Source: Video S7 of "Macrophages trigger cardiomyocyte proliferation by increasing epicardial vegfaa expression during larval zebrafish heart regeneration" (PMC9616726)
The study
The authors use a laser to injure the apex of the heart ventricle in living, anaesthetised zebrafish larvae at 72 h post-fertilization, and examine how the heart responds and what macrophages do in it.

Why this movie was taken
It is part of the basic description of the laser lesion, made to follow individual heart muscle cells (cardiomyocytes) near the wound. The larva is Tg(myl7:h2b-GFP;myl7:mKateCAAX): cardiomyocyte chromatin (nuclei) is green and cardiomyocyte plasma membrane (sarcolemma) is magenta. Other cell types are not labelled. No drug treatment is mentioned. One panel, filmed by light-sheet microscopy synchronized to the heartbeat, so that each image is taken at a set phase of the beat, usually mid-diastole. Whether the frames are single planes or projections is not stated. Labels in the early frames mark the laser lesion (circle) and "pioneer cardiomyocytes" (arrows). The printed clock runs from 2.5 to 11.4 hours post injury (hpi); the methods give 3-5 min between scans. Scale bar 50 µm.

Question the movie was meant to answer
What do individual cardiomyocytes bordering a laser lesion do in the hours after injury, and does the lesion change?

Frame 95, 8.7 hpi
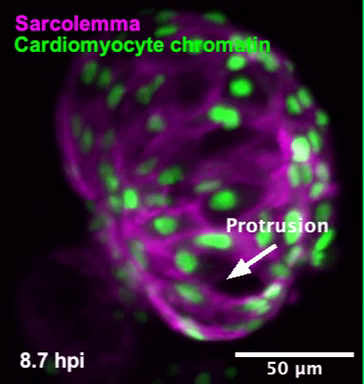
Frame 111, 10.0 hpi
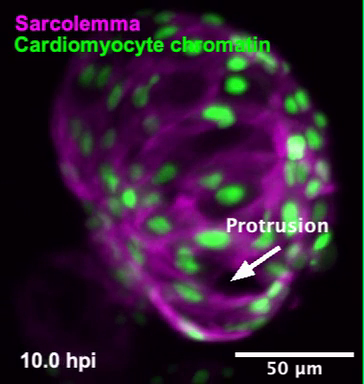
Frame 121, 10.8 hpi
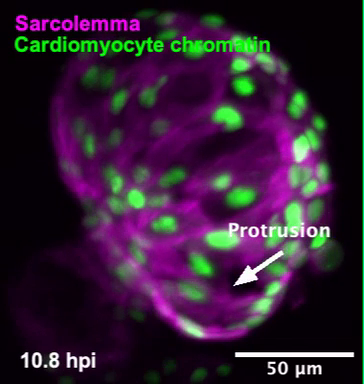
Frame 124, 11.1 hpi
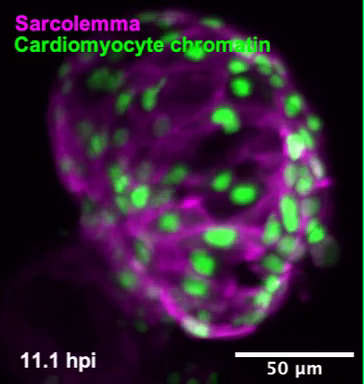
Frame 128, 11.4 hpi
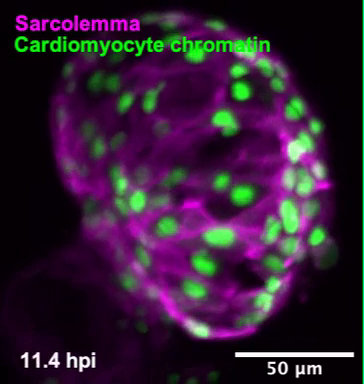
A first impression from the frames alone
The round body keeps diffuse GFP and stays parked for nearly three hours, which fits a swollen cell remnant at least as well as a digesting phagocyte. Seen: from 8.7 hpi a smooth round body, about 10-12 µm across later on, carries weak even H2B-GFP signal with little sarcolemma signal. It stays beside the wall to 11.4 hpi after the bright specks vanish. Known: GFP is dimmed by acid, while many red proteins tolerate acid better, so a phagocyte digesting this cell would often lose green before red. Inference: even green filling without obvious red, in a body that stays in place, suggests histone-GFP released into a swollen dying cell (secondary necrosis) or a not-yet-acidified compartment. This challenges the reading that the remains are being digested.

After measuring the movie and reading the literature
Faint cell may have swallowed a dying nucleus
In one zebrafish larva, a faint body already lay beside a dying heart-muscle cell about three hours before it slowly filled with that cell's green nuclear protein, which fits a scavenger cell with a large meal somewhat better than a swollen dead cell, but no marker was there to prove it.

No phagocyte marker, dead-cell dye or acid-stable tag was imaged on this body, and it is one body in one larva. Its identity therefore cannot be settled from the movie.

What is seen: as a dying cardiomyocyte's condensed nucleus breaks up on the outer flank, a round body about 13-14 µm wide beside it fills evenly with green from about 8.6 hpi and stays to 11.4 hpi. Green rises to 38 and ends at 35. The last bright fragment moves up to 6.5 µm between scans and fades as the diffuse green grows, which suggests a fluid interior.

The first reader's start time is wrong. A dim magenta body lies at the same flank from about 5.2-5.6 hpi, overlapping debris spheres in the stretch labelled 'Debris removal'. Its lack of green is partly clipping: Video S3, apparently the same larva, shows low chromatin-channel signal there. Video S3 also shows almost no sarcolemma signal, at odds with the magenta in Video S7, so the source of the dim red is unknown.

The red argument does not hold as stated. Red is weak, but it fell by about 45% before green appeared and did not fall afterwards, rising in the body mask. Against me, GFP remains 1.5-2 times red in display units, so the reader's own refutation criterion was not met. Early shape change, which would favour a living cell, is clear only in frames 54-66, where debris contaminates the mask.

I lean to a phagocyte of some kind (about 65%), because a dim body with a tenth of the wall's sarcolemma signal was there about three hours earlier. A swollen remnant, perhaps starting as a bleb, is a serious rival (about 28%): even green and tumbling fragments fit it equally well. Digestion is not shown. Lasting green does not exclude ingestion, since the source paper shows GFP debris in a macrophage at 9 hpi, though GFP is known to quench gradually in acid phagolysosomes.

The source paper reports macrophage debris removal, but not this body in the passages and figures viewed; Fig. S2d crops it out. Phagosome-like structures of about 10 µm around laser-killed cells are known in zebrafish microglia. No other opened movie could test repetition (0 of 3). What remains new is a single time course. Labelled macrophages with an acid-stable nuclear tag would decide it.

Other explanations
1. Swollen remnant of the dying cardiomyocyte (the first reader's reading): about 28%. For: even GFP, smooth outline, mobile fragments, GFP that keeps rising for about two hours and falls only from 38 to 35 at the end. Against: a dim body is there about three hours earlier and magenta is far below the wall, though an early bleb of the same dying cell would explain both. Test: annexin V or a permeability dye; not run, not possible here.
2. Artefact (bleed from the bright nucleus, compression, overlap in projection, frame-95 image step): about 7%. Against: sharp edge over 34-35 frames, green present at frame 94 before the step, and green persisting after the fragment fades. Compression blocks and saturation make absolute intensities unreliable.
Macrophage, neutrophil and epicardial or pericardial phagocytes cannot be separated here; all are inside the 65%.
The argument that green should go before red concerns compartment pH, not ingestion; it cannot choose between a remnant and a phagocyte whose vacuole is not yet acid, as the first reader also noted.

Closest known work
Nearest: PMC9616726 (source; passages opened): same injury, macrophages internalise GFP myocardial debris, still visible at 9 hpi. Left as new: the time course of one H2B-GFP nucleus fragmenting and its green spreading through one round body, in 1 larva, with the body's identity unproven.
PMC4553390 (passages opened): zebrafish spinal microglia enclose laser-killed neurons in a phagosome-like structure about 10 µm in size. Similar size and situation; a labelled phagocyte, other tissue, no histone tag in the passages read.
PMC7612538 (passages opened): CharON in Drosophila and cultured cells; GFP from corpses gradually quenches on acidification. Same premise as the first reader; here green does not clearly fall.
PMC9674339 (passages opened): zebrafish microglia engulf apoptotic neurons one at a time.
PMC13250125, PMC11024195: abstracts only, not opened.

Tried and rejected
Whole-window body mask: mixes wall blur and body, so late green values (1-28) were not used; replaced by checks. Integrated green as mass balance: nucleus saturated and neighbours drift through the window; rejected. First fragment detection missed frames; redone in a check. Shape change as proof of a living cell: holds only for frames 54-66, contaminated by debris; rejected as proof. Zero green before frame 90 as proof of no GFP: rejected because mmc5 shows low chromatin-channel signal there. Earlier wording that red 'neither falls nor vanishes' was wrong: it falls about 45% before green, frames 66-88.

